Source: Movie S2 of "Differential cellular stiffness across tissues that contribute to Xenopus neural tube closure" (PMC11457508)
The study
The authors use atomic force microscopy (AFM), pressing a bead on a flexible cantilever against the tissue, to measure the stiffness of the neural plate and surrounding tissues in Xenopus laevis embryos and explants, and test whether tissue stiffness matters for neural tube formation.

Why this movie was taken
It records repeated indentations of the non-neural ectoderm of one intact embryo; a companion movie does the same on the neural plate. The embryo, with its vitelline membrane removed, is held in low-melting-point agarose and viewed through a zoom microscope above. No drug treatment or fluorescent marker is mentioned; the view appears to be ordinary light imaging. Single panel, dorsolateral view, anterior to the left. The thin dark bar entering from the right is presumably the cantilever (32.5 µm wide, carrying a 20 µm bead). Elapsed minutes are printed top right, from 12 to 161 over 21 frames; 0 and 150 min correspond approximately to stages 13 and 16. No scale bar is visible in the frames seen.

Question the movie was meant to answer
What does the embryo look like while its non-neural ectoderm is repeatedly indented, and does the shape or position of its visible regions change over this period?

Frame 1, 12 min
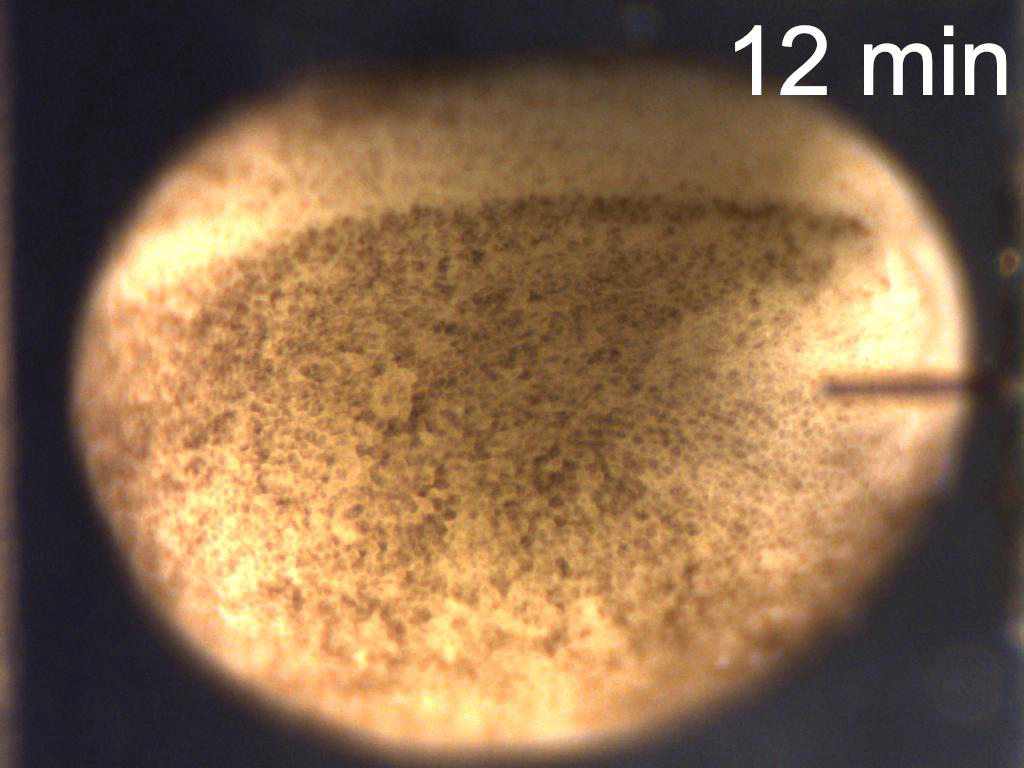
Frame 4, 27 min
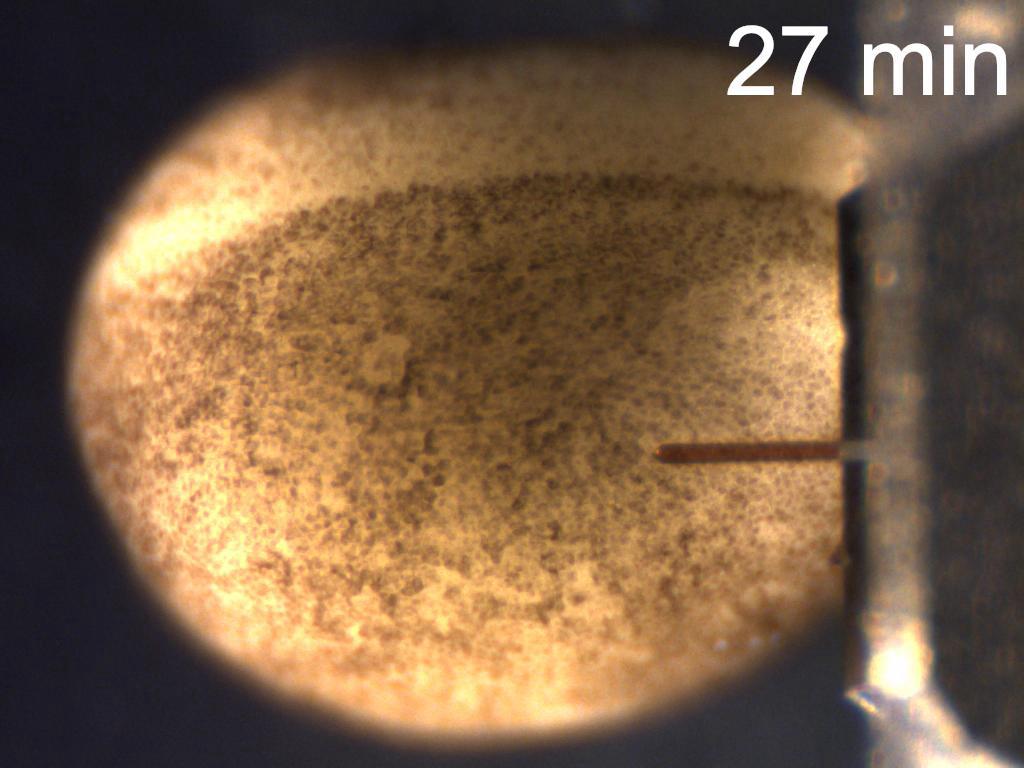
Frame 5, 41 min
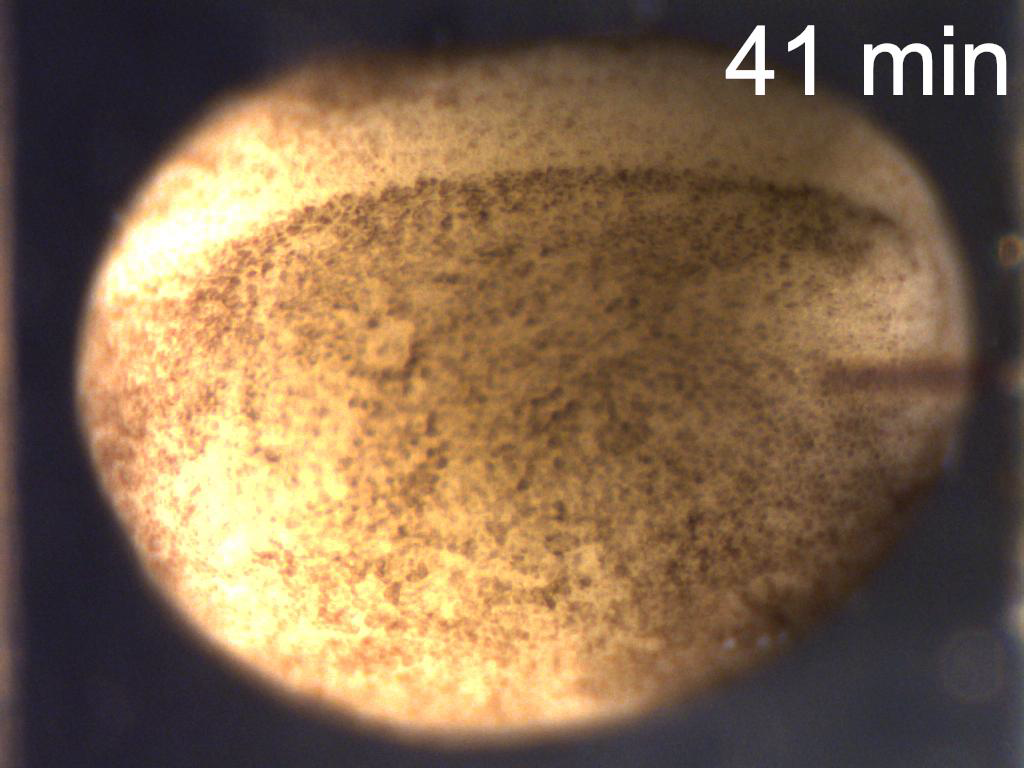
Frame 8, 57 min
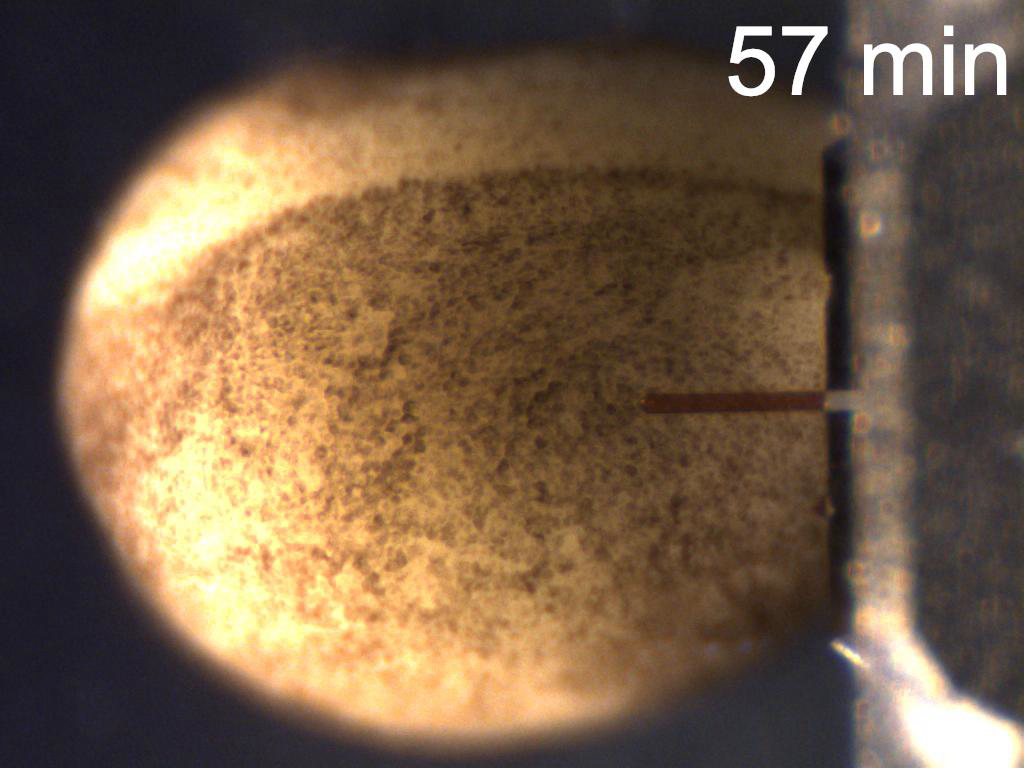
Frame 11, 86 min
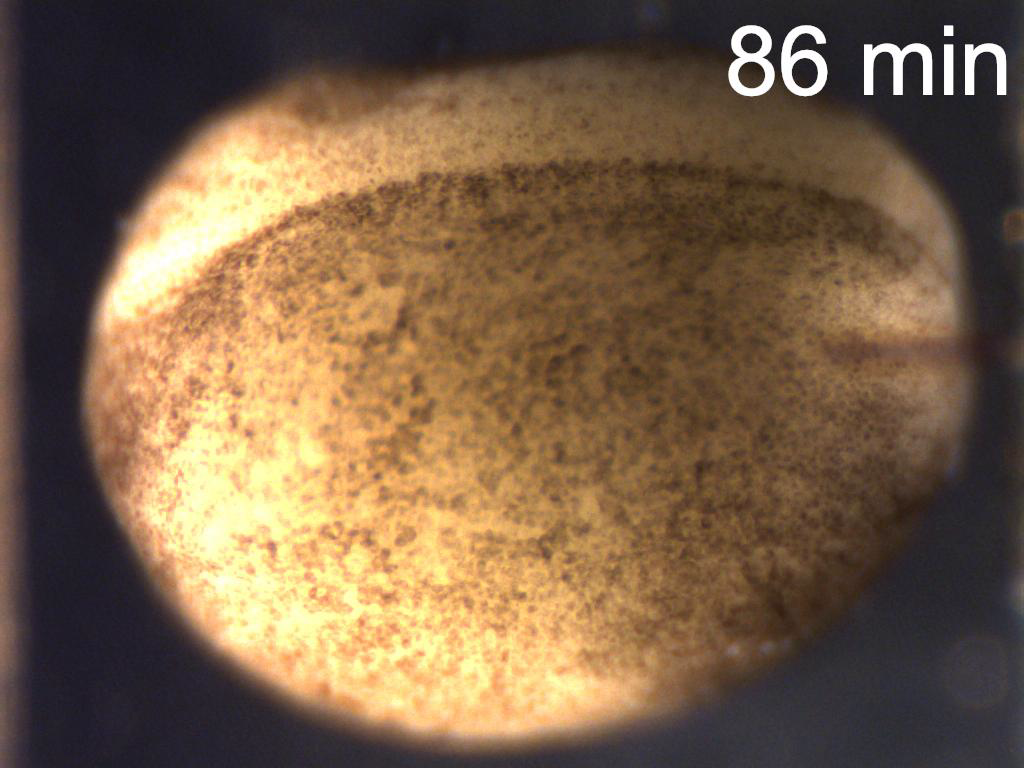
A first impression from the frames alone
The plate narrows far more than it lengthens, so its visible surface shrinks by nearly half while the epidermis expands. Tracked widths in the notes fall from about 400 to 160 µm (a factor of about 0.4), while the same tissue lengthens by somewhat more than a third. The product is roughly 0.55. Convergent extension at constant surface area would have needed about 2.5-fold lengthening. The missing area must go into apical constriction and thickening, tilting into the folds, or surface hidden by relief. Over the same period the mid-flank epidermis lengthens by about a third with little narrowing, and the ovoid outline barely changes, so the epidermis may take over the surface the plate gives up. The strains come from tracked cells and assume a round cross-section; the area exchange is inference.

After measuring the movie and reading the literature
Frog neural plate loses visible area, flank expands
In the two filmed frog embryos, the visible surface of the near or whole future spinal cord plate shrank to half or less while the central skin of the flank grew by about a quarter or more, matching what is already known from cell-level studies.

What is missing comes first. These movies show no cell outlines, tissue thickness or three-dimensional relief, so they cannot test apical constriction, thickening or true area. They can test movement of the visible surface, and that movement is real.

The dark row in Movie S2 is most likely the dorsal midline, as a similar row runs along the centre of the plate in dorsal Movie S1. Pigment speckles were followed through 11 unobstructed frames. Ten pairs one to two minutes apart give area ratios within 1% of one, and a second tracker agrees in direction, though it differs by 5-7 pixels in the plate at the end.

In 2 of 2 embryos visible plate area falls and near-flank area rises. In S2 the near inner half-plate lengthens 1.55-fold but falls to 0.39 of its area, or 0.51 with the fold edge. Central flank lengthens as much and gains 24-35%. In S1, seen nearly face-on, the plate falls to 0.74 by 84 min and 0.34 by 160 min; near flank gains 31-47%.

Some measurements go the other way. The strip just across the midline in S2, foreshortened and first out of focus, stays near its starting area. The anterior flank in S2 shrinks to 0.82. The far flank in S1 dips before ending at 1.08. The proposed exchange of plate for epidermis balances in one patch, but varies from 0.86 to 1.09 in others and fails in S1 at 0.80-0.83. It is therefore only qualitative.

Tilt cannot be ruled out, but alone it would need a mean slope of 40° at 101 min and 67° at 161 min. Stage-16 sections show a steep inner wall and flatter tissue beside it. I infer a true loss of 30-50%, with tilt adding to the late fall.

The source paper uses these movies for stiffness; I found no such strain measurement. The nearest paper opened, PMC9340557, already reports shrinking plate cells and enlarging ectoderm cells in Xenopus, with passive ectoderm expansion. PMC9010020 also reports plate apical area loss.

What remains is that elongation continues during area loss in both embryos, whereas PMC9340557 describes two phases. With two embryos, unmeasured relief and unmatched windows, that is only a lead. The finding is ordinary neurulation, and of low interest.

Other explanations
1. Plate area conserved, loss is all tilt or hidden surface. For: the S2 loss steepens after 101 min as folds rise and the near wall turns from the viewer. Against: needs 40° mean slope at 101 min and 67° at 161 min; S1 loses 26% by 84 min face-on; sections flatter on average. Cannot be excluded without 3D. About 12% as the whole explanation; a likely contributor late.
2. Roll or projection geometry. Against: centre and axis changes leave plate at or below 0.51 and flank at or above 1.25; repeats face-on. About 3%.
3. Tracking or focus error. Against: nulls near 1, second tracker agrees in direction. For: trackers diverge 5-7 px late in the plate. About 3% for the whole effect.
4. Embedding or indentation. No unindented control exists; the plate shrinks in S2, where it was not indented. About 2%.

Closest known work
Nearest: PMC9340557 (opened), X. laevis cell tracking: plate apical area falls, area of surface ectoderm cells next to the plate rises, ectoderm expands passively. Same phenomenon at cell level. Differs: extension precedes constriction there, with AP length falling during constriction; here elongation and area loss overlap. What is left as new is only tissue-level numbers and that overlap, in two embryos.
PMC9010020 (opened): X. tropicalis; apical area decreases in anterior and posterior plate. Flank not covered in passages read.
PMC5106510 (opened): model of Xenopus closure with constriction and cell elongation.
PMC10733383 (opened): constricted and expanded plate cells at stage 15.
PMC9868421 (opened): plate narrowing correlates with somitic mesoderm convergent extension.

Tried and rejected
Closed plate-for-epidermis area exchange: sum 1.01 in one patch, but 0.86-1.09 in others and 0.80-0.83 in S1. Polyline widths (x0.55) rejected as inflated by jagged tracks; area/length used. The rim traced back to rows 260-340, so the plate edge is uncertain and two strips are given. The frame 1 outline fit failed, so a manual centre was used. The full-resolution flow run stopped after six of ten pairs and was replaced.

